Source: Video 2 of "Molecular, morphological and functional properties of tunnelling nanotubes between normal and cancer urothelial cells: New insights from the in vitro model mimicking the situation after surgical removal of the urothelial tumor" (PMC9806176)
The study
The authors compare tunnelling nanotubes (TNTs), thin membranous tubes connecting cells, in cultures of T24 cells (human invasive bladder cancer line) and normal porcine urothelial (NPU) cells.

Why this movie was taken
It is part of the test of TNT mechanics with optical tweezers. By file number and supplement list this is the T24 recording (Video 1 is NPU); no label in the frames confirms it. Living, unlabelled cells are kept at 37 °C and viewed in transmitted light (grey), 60x water objective. Added silica beads, 1.5 µm across and coated with anti-integrin beta 1 antibody, serve as handles. In the protocol a trapped bead is held on a TNT for 30 s, then pulled perpendicular to it at 1 µm/s by moving the stage, so the whole field can shift; the maximum trap force is about 110 pN. Single panel, 256 x 256 pixels, 409 frames; no clock or scale bar, frame interval not stated.

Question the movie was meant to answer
How does a TNT of this cell type respond, in shape and position, when a bead is placed on it and pulled sideways?

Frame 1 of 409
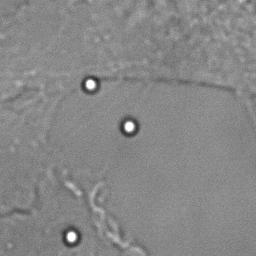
Two bladder cancer cells, T24 by the file number, are linked by a very thin, straight nanotube, and the middle bead already sits on it. The tube is barely above background: one part runs from the bead to the tip of the lower cell's curled process, the other to the margin of the granular cell, about 9 µm in all judged against the 1.5 µm beads. It is straight through the bead, so it is probably held taut at both ends and carries no sideways load yet. In earlier work most T24 nanotubes contained microtubules together with cytokeratin 7 filaments (PMC6244236); what this one contains cannot be seen.

The antibody on the bead should grip integrin beta 1 in the tube's membrane, so a sideways pull will test the tube's tension, its bending stiffness, its anchorage and whether the cells can feed it more membrane.

The darker, bowed strand beside the granular cytoplasm is probably that cell's tense margin, since it curves inward along the cell. A second bead rests on its left end and a third lies near the lower cell. The curled processes nearby are probably filopodia or ruffles of an active margin.

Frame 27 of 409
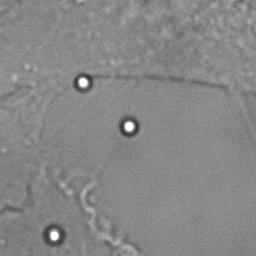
The nanotube is beginning to be bent. It and its bead rest together until about frame 14, probably the end of the hold; then the stage carries both cells sideways, almost at right angles to the tube, while the trap holds the bead. By frame 27 the cells have moved about 0.7 µm, and the tube makes a shallow angle at the bead with both legs still straight. The bead has barely moved in its trap, so the force is still small.

Straight legs meeting at a bend are the shape of a taut, flexible thread; a stiff rod would curve over its whole length. The margin of the granular cell keeps its bow and is not drawn toward the bead at the tube's upper end, so that anchorage holds.

The bead on that margin moves with the cells, so it is probably bound to cell or substrate. The bead near the lower cell shifts further and starts earlier, so it seems unattached and diffusing. The lower cell's short process changes from a smooth rod to two spots, probably flexing out of focus.

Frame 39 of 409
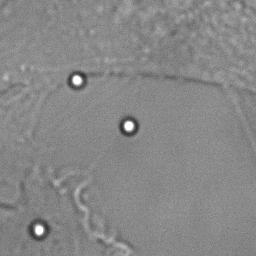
The nanotube is now clearly bent into a shallow V at the trapped bead, with its two straight legs meeting at roughly 160°. The stage has carried the cells another 0.6 µm across the tube's line, so the anchored ends move away while the bead stays behind. The tube pulls back: the bead has been drawn about 0.06 µm from its resting place in the trap, toward the tube's original line. The tube's path has lengthened only slightly, by about 3%, which slack or a little extra membrane could supply.

Neither end gives way: the granular cell's margin keeps its bow where the tube meets it, and the lower leg still ends at the tip of the lower cell's process.

The bead near the lower cell moves about two and a half times as far as the cells, unevenly, with most of its shift between frames 29 and 37; it is probably loose and diffusing or carried by flow. On the lower cell's short process an arched filament becomes more distinct, probably bending into focus; new outgrowth is not shown.

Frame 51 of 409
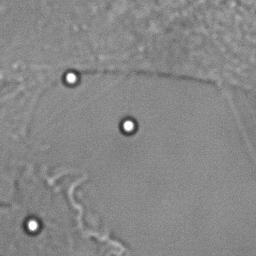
The pull on the nanotube grows as the stage carries both anchored ends another 0.6 µm past the trapped bead, mainly across the tube's line. The V at the bead deepens, and the bead is now drawn about 0.11 µm back in its trap, almost twice as far as at frame 39. Displacement rising with the bend means the tube resists like a stretched elastic thread. In kidney-derived cells, too, nanotubes behave as elastic structures when pushed sideways (PMC9551289).

The legs stay straight on either side of the bead, so tension dominates over bending stiffness. The granular cell's margin and the bead on it move together without local distortion.

The bead near the lower cell moves back and forth, with the cells, then against them until about frame 45, then with them again. These reversals fit Brownian motion of an unbound or loosely tethered bead better than the steady flow I allowed earlier. The lower cell's curled processes keep their shapes while carried along.

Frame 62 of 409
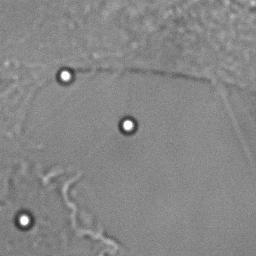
The nanotube is being bent further: its legs now meet at the bead at about 150°, and their combined length has grown from about 9 to 10 µm. Extra tube is therefore being supplied, either from membrane in the two cells, by unfolding of membrane in the tube, or by elastic stretch. The bead is drawn about 0.16 µm back in its trap, so the load keeps rising as the cells move another 0.6 µm.

Both ends hold. The granular cell's margin keeps its bow beside the attachment, and the lower leg still meets the tip of the lower cell's process.

The bead near the lower cell travels about one and a half times as far as the cells, with a small reversal around frame 60, consistent with Brownian motion added to the stage movement. On the lower cell's short process, one of the two spots fades and the far part of the arched filament dims, leaving a rod-like form. This partial return supports reversible flexing through the focal plane over growth or loss.

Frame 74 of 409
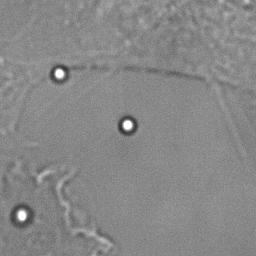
The nanotube's bend sharpens to about 137° over this interval as the cells are carried a further 0.6 µm across its line. Its path is now about 10.6 µm, roughly a sixth longer than when straight, yet neither leg sags or breaks. The bead is drawn about 0.20 µm back in its trap. This increase is smaller than in the previous interval although the stage step is the same, so the resistance is starting to level off, as when a tube lengthens by drawing in membrane.

The granular cell's margin stays undeflected where the tube joins it, so the added length has not come from that anchorage being pulled out.

The bead near the lower cell no longer outpaces the cells and reverses around frames 70 to 72. Its dark ring also widens from frame 64, so it has probably moved in depth; three-dimensional Brownian motion fits. The lower cell's short process shows a longer faint arch around frames 64 to 66, then mainly its bright base, which favours passive flexing over growth or retraction.

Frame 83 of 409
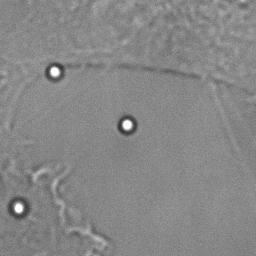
The nanotube's two legs now meet at about 120° at the trapped bead, which lies over 3 µm to the side of the tube's original line relative to the cells. The path has reached about 11 µm, and the bead is drawn about 0.24 µm back in its trap. The legs remain straight and thin, so no kink, break or thickened slack is seen along the tube.

The angle matters physically. Two legs under equal tension that meet at 120° pull on the bead with a force equal to the tension in one leg, so any sharper bend would make it easier to draw out a third tube than to bend the first further.

The granular cell's margin keeps its bow. At its right a straight, pale fibre meets or crosses it and moves with the cells, perhaps a retraction fibre or another nanotube. The bead near the lower cell moves about a third of a bead width relative to that cell, mainly between frames 77 and 81, while its dark ring narrows, consistent with Brownian motion in depth.

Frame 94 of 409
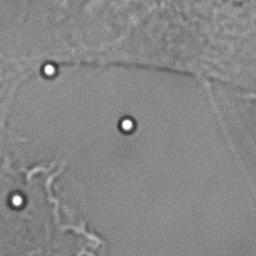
The nanotube reaches its greatest bend: the legs meet at about 118°, with the corner 2.6 µm from the tube's original line and still against the trapped bead. The cells have moved another 0.5 µm, and the path is now about 11.5 µm, over a quarter longer than at rest. The bead is drawn about 0.27 µm back in its trap, so the load has risen again, but more slowly than at first.

The lower leg runs in line with short prongs at the tip of the lower cell's process, so that tip probably bears the load. The granular cell's margin stays undeflected at the other end.

More of the pale fibre at the right has come into view. It now looks like at least two diverging lines bordering a darker strip, so they may be edges of a thin lamella or separate fibres. The bead near the lower cell moves in two steps, early and after frame 90, while lagging the cells, consistent with a loose bead. The short process's arch becomes more continuous toward its tip, probably flexing into focus.

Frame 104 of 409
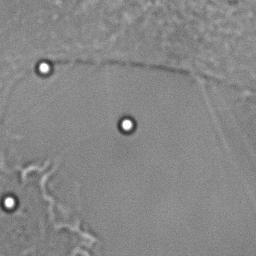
The nanotube stops bending and starts to yield in a different way: the corner between its legs stays about 2.6 µm from the original line while the bead begins to leave it behind. The corner now lies about 1.3 to 1.5 µm from the bead's centre, beyond the bead's surface, so a short third arm has probably begun to form between them. The bead's displacement in the trap has levelled off at about 0.27 µm. A steady force during continued extension suggests that fluid membrane is being drawn out, as in tethers pulled from cells, although the two legs might also be zipping together beside the bead.

The granular cell's margin keeps its bow. Its dark line can be followed more clearly past the pale line along the granular cell, as expected for a continuous cell edge.

The bead near the lower cell first outruns that cell, mostly before frame 97, then nearly stalls until about frame 102, still fitting Brownian motion. The short process keeps its continuous arch, with no clear growth or retraction.

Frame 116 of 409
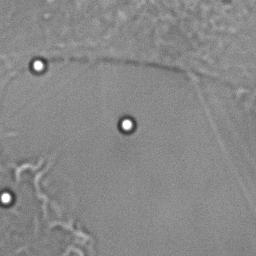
The nanotube now has three arms: its two straight legs meet at a junction that has stopped moving relative to the cells, and a thin tether leads from there to the trapped bead, about 2.1 µm to the bead's centre. As the stage carries the cells another 0.6 µm, only this third arm lengthens. The bead's displacement in the trap stays at about 0.28 µm, so the tether is being drawn out at nearly constant force.

The legs still meet at about 118°. Fluid membrane tubes under equal tension meet at 120° (PMC10339789), so all three arms probably carry similar tension, with little stiffness from any internal filaments at the junction.

The granular cell's margin does not deflect. The pale line at its right can be followed as a long, straight edge or fibre. The bead near the lower cell first drifts against the cells' motion until about frame 108, then overtakes them until frame 112, then steps across by frame 114, as a loose bead would. The lower cell's processes keep their shapes.

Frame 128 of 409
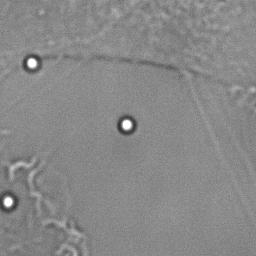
The tether drawn from the nanotube keeps lengthening, to about 2.7 µm from junction to bead centre, while the junction and both legs stay where they were relative to the cells. The bead's displacement in the trap is unchanged at about 0.28 µm. Added length without added force means that membrane reaches the tether easily, from the tube, from the two cells, or from both.

The three arms meet at close to 120°, so their tensions still balance. The two end anchorages do not visibly move.

The pale breaks in the granular cell's margin travel with it; one of them lies where the tube's upper leg joins, so it is probably a contact or crossing and not cargo.

The bead near the lower cell barely moves until about frame 122, then steps against the cells' motion and away from the margin by frame 128. It ends more than half a bead width from its earlier place relative to that cell, as in Brownian motion. Beside that cell's short process a very faint arc is present, without measurable outgrowth.

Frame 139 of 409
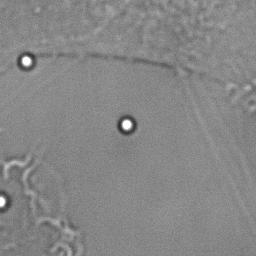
The nanotube's third arm is now unmistakable as a thin, straight tether about 3.2 µm long, running from the fixed junction to the trapped bead. The stage carries the cells another 0.6 µm and this arm takes up the movement. The bead is displaced by about 0.29 µm in its trap, hardly more than before, so the tube still yields by lengthening at nearly constant force.

The legs keep their angle and neither anchorage visibly gives way. The whole branched structure is about 13.7 µm long, half as long again as the original tube, so membrane must have been recruited or unfolded.

A clear pale break interrupts the granular cell's margin where the pale line meets it, and the dark line resumes beyond, heading toward bright granular or ring-like structures that have come into view. They may be ruffles, short protrusions or vesicles.

The bead near the lower cell jumps ahead of that cell by frame 130, goes back by frame 132, then jumps ahead again, as a loose bead would, and is leaving view.

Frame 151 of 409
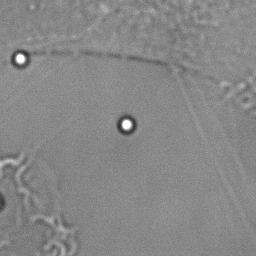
The tether drawn from the nanotube extends to about 3.8 µm as the stage continues, while the junction stays fixed relative to the cells and its three arms keep angles near 120°. The bead is drawn about 0.30 µm back in its trap, only slightly more than when the tether first formed. This slow creep at high extension could reflect viscous drag of membrane flowing through the junction.

The granular cell's margin keeps its bow and its pale breaks, so the load at the tube's upper end is too small, or too well anchored, to distort it.

On the lower cell, the very faint arc can now be traced through most of the interval, running outside the curled processes from the upper one down toward the lower. It may be the margin of a thin, flat lamella, in which case some curled lines could be ruffles on its surface. The tube's lower leg meets the cell near its upper end. Outgrowth is not shown.

The bead near the lower cell is now reduced to part of its dark ring, so its motion can no longer be judged.

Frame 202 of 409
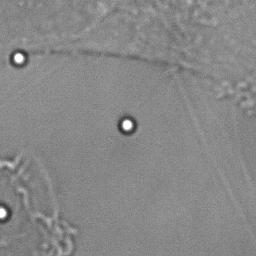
The nanotube holds its stretched, three-armed shape as the stage stops at about frame 159. The junction, both legs and the 4.1 µm tether then stay in place, with arms meeting at about 116° to 124°. The bead meanwhile creeps back toward its original trap position, its displacement falling from about 0.30 to 0.25 µm. The tension therefore relaxes partly but does not vanish, as expected if membrane flow or cytoskeletal rearrangement dissipates part of the load while membrane tension sustains the rest. In tethers from fibroblasts and neurons too, holding the bead still gives a steady-state force (PMC9887938).

With the stage at rest, the cells' own activity stands out. The lower cell's faint arc brightens into a continuous rim whose middle part moves inward by roughly 0.3 µm. This supports a lamella margin, probably thickening or lifting as it retracts slightly. Behind it, a winding ridge breaks into shorter pieces, as dorsal ruffles might. The granular structures at the other cell also rearrange.

The loose bead returns to view and shifts about half a bead width between frames 177 and 185, then nearly settles.

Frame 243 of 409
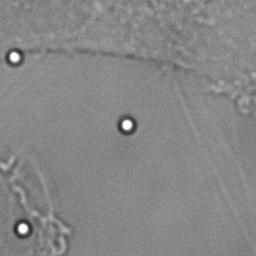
The nanotube first stays under steady load, then is pulled again. Until about frame 229 the stage rests and the bead drifts a little further back toward its trap position, its displacement falling to about 0.24 µm. The stage then moves again, about 0.4 µm by frame 243, and the displacement rises to about 0.26 µm. The junction keeps its place and the tether grows to about 4.5 µm, so the second pull again draws membrane out without bending the legs further. The lower leg has become fainter but can still be followed.

The bead near the lower cell travels more than one and a half bead widths relative to that cell, fast until about frame 216 and slower afterwards, toward its outer processes. The tight tether its earlier stillness could suggest is therefore unlikely. Its outward course also argues against coupling to retrograde actin flow, so diffusion with some fluid flow is more likely.

Behind the lower cell's rim the broken ridge rejoins into a more continuous line, supporting reversible ruffle remodelling. The granular structures on the other cell spread into a chain, consistent with active membrane there.

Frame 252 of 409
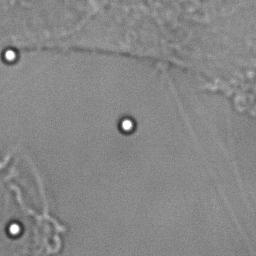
The tether pulled from the nanotube lengthens to about 4.9 µm as the stage carries the cells another 0.45 µm. The junction with the two legs hardly moves relative to the cells, and the three arms still meet near 120°. The bead's displacement stays at about 0.27 µm, close to the level of the first pull, so the earlier pause did not noticeably stiffen the tube or exhaust its membrane supply.

The granular cell's margin and the bead on it travel with the cells without distortion, so the upper anchorage still holds.

The bead near the lower cell roughly keeps pace with that cell until about frame 249, then steps away by frame 251, ending about a quarter of a bead width back from the outer processes it had been approaching. This reversal weakens the steady fluid flow I suggested earlier and favours Brownian motion. The lower cell's rim and ridge keep their overall shapes over this short interval. The granular structures on the other cell shift slightly in outline.

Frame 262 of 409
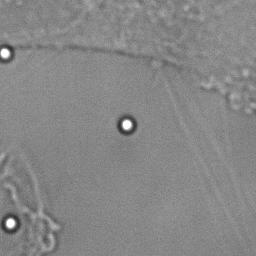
The tether keeps extending from the nanotube's junction, to about 5.4 µm, as the stage moves the cells just over 0.5 µm. The bead's displacement in the trap is about 0.27 to 0.28 µm, so the force is again nearly flat. The two legs and their corner do not follow the bead, so the sideways movement is absorbed by new tether and not by the tube being dragged further. This is the behaviour of a fluid membrane under near-constant tension; a solid fibre would pull harder as it stretched.

The bead near the lower cell drifts toward that cell's outer processes until about frame 260, then jumps back by frame 262, with reversals across that direction too. This fits Brownian motion better than steady transport by flow or actin.

The pale line at the right of the granular cell's margin is now continuous over a longer length, beside at least one fainter line. Their straightness suggests taut fibres, possibly other nanotubes, or edges of a thin lamella; the bead does not load them. The lower cell's rim and ridge keep their shapes.

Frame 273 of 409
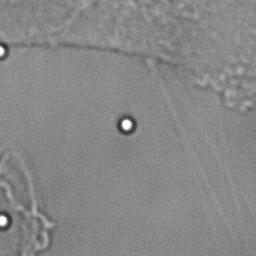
The tether from the nanotube reaches about 5.9 µm, and the tube with its three arms is now about 16 µm long in total against 9 µm before the pull. The cells have moved another 0.5 µm, and the bead's displacement in the trap is about 0.29 µm. The force thus creeps back to about the level it had at the end of the first pull. Neither the junction nor the legs show a break, and the granular cell's margin stays undeflected.

The bead on that margin is now leaving view. The tube does not end there, so this does not affect how its own anchorages are judged.

The bead near the lower cell hardly moves until about frame 269, while the cell slides beneath it, then steps back quickly by frame 273. This stall and reversal again fit Brownian motion of a loose bead and show no lasting capture by the cell's processes.

The lower cell's rim can be traced more continuously around its upper bend from about frame 267, probably as that part tilts or thickens near focus.

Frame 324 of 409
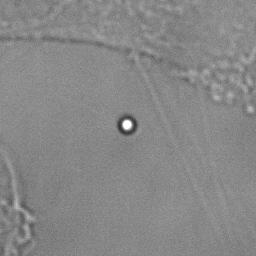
The nanotube's tether is drawn to about 7.5 µm before the stage stops at about frame 307. The junction still sits about 2.5 µm from the tube's original line, and the arms meet at about 117° to 123°. Total length is now close to 18 µm, twice that of the straight tube. During the movement the bead is drawn about 0.30 µm back in its trap; within the first frames of rest this starts to fall, to about 0.27 µm by frame 324. The second pause thus repeats the partial relaxation of the first, while the shape is held.

The bead on the granular cell's margin and the loose bead have both left view by about frame 299.

The dark margin of the granular cell runs close to the granular cluster. The cluster's rounded bodies shift slightly against one another, consistent with small blebs, ruffles or vesicles. The lower cell's rim keeps its arch but lies slightly further inward than at frame 273, by about 0.2 µm, so a slow retraction of this margin may be continuing.

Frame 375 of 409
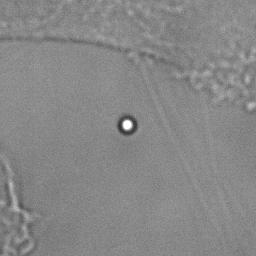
The nanotube stays stretched in its three-armed shape for the whole rest period, with the junction, the legs and the 7.5 µm tether unchanged. The trapped bead again creeps back, from about 0.27 to 0.24 µm of displacement, so part of the tension is lost while most persists. A lasting restoring force with no change of length is what membrane tension in a tube open to large membrane reservoirs would give. No end lets go.

The granular cell's membrane remodels meanwhile. Two bright, rounded bodies on the cluster's lower edge persist until about frame 349, then lose definition and break into smaller shapes. Blebs may be shrinking, or ruffles folding back or tilting out of focus.

The upper end of the pale line at the right shifts along the margin by up to a third of a bead width while its lower part barely moves. Its contact is probably sliding or being remodelled, yet the margin does not deflect.

The lower cell's rim draws inward by a further 0.2 µm or so, consistent with slow retraction, and a loop beside it becomes clearer.

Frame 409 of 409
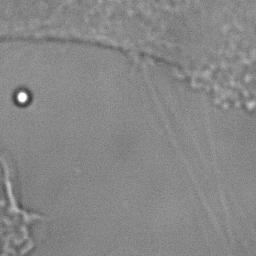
The nanotube recoils. Just after frame 376 the bead leaves the trap, and the tube pulls it back about 10 µm: almost half of this in two frames, the rest over about eight more, slowing as it goes. It comes to rest within about 0.3 µm of the line the straight tube had before the pull. The upper leg then runs straight from the granular cell's margin to the bead, and neither the corner nor the long tether remains visible.

The bead's displacement in the trap was not rising before this, so the trap was probably switched off, not overpowered. Being steered by the trap would not explain a slowing return onto the tube's own line. The bead now jitters several times more than when trapped but stays put, so it is still bound to the tube.

The tube therefore survived being doubled in length and recovered its shape elastically, its excess membrane presumably flowing back to the tube and cells.

The lower cell's rim draws inward again, by about 0.3 µm, while a short spike beside it becomes clearer by frame 381 and persists. Actin remodelling there probably continues.

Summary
Two T24 cells (by file number) are joined by a very thin nanotube, about 9 µm long, running from the tip of the lower cell's process to the margin of the granular cell. The trapped bead sits on it from the start. From frame 14 the stage carries both cells sideways, at about 82° to the tube, and the tube bends into a V with straight legs. The bend sharpens to about 118° by frames 84–94. The corner then stays fixed and a thin tether grows from it to the bead, making a three-armed Y with angles near 120°. The tether reaches 4.1 µm when the stage rests (frames 159–229) and 7.5 µm after the second pull (frames 229–307). Just after frame 376 the bead leaves the trap and the tube pulls it back about 10 µm within some ten frames, onto the tube's original line.

Meanwhile the lower cell's faint arc brightens into a rim by frame 202, probably a lamella margin, then retracts slowly, by about 1.1 µm at mid-height by the end. Ridges behind it break and rejoin, and rounded bodies on the granular cell rearrange.

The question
This tube first bends, then yields by drawing out membrane, and recovers fully in shape. While it bends, the bead is pulled back in its trap by up to about 0.27 µm, in step with the bend. Once the tether forms, this displacement stays near 0.27–0.30 µm although the structure lengthens from about 11.5 to 18 µm. A near-constant force, straight legs and 120° angles point to tension of a fluid membrane as the main resistance, since fluid tubes under equal tension meet at 120° (PMC10339789). Bending stiffness adds little. At rest the displacement falls by a fifth or less, so most of the tension persists. The granular cell's margin does not deflect and neither end detaches. In the companion recording of normal cells (Video 1) the tube stays a V without a visible tether, and finally slips off the bead while the bead stays trapped. Single recordings cannot show that this is a difference between the cell types. Forces in piconewtons cannot be given without the trap stiffness, and lengths assume the same magnification in both movies.

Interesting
1. The V becomes a Y as its angle reaches about 120°. Either a new tether is drawn from the tube, or the two legs zip together beside the bead. Confidence is high in the geometry, low in the choice between them. Membrane dye would test this: zipped legs should be about twice as bright as one leg, a single tether similar.

2. The tube doubles in length without much extra force, so membrane must be supplied from the cells or from folds in the tube. Most T24 nanotubes contain microtubules and cytokeratin 7 (PMC6244236), which should not flow into a tether. The tether may therefore be filament-free; confidence is moderate. Live labels for actin, microtubules and membrane during the pull, with actin depolymerisation as a comparison, would test it.

3. The lower cell's rim brightens and retracts while the tube pulls on that cell. The two may be unrelated, since the retraction continues through the rests; confidence that it retracts is high, that the load causes it low. Repeating the recording without a pull, with live actin imaging, would test this.

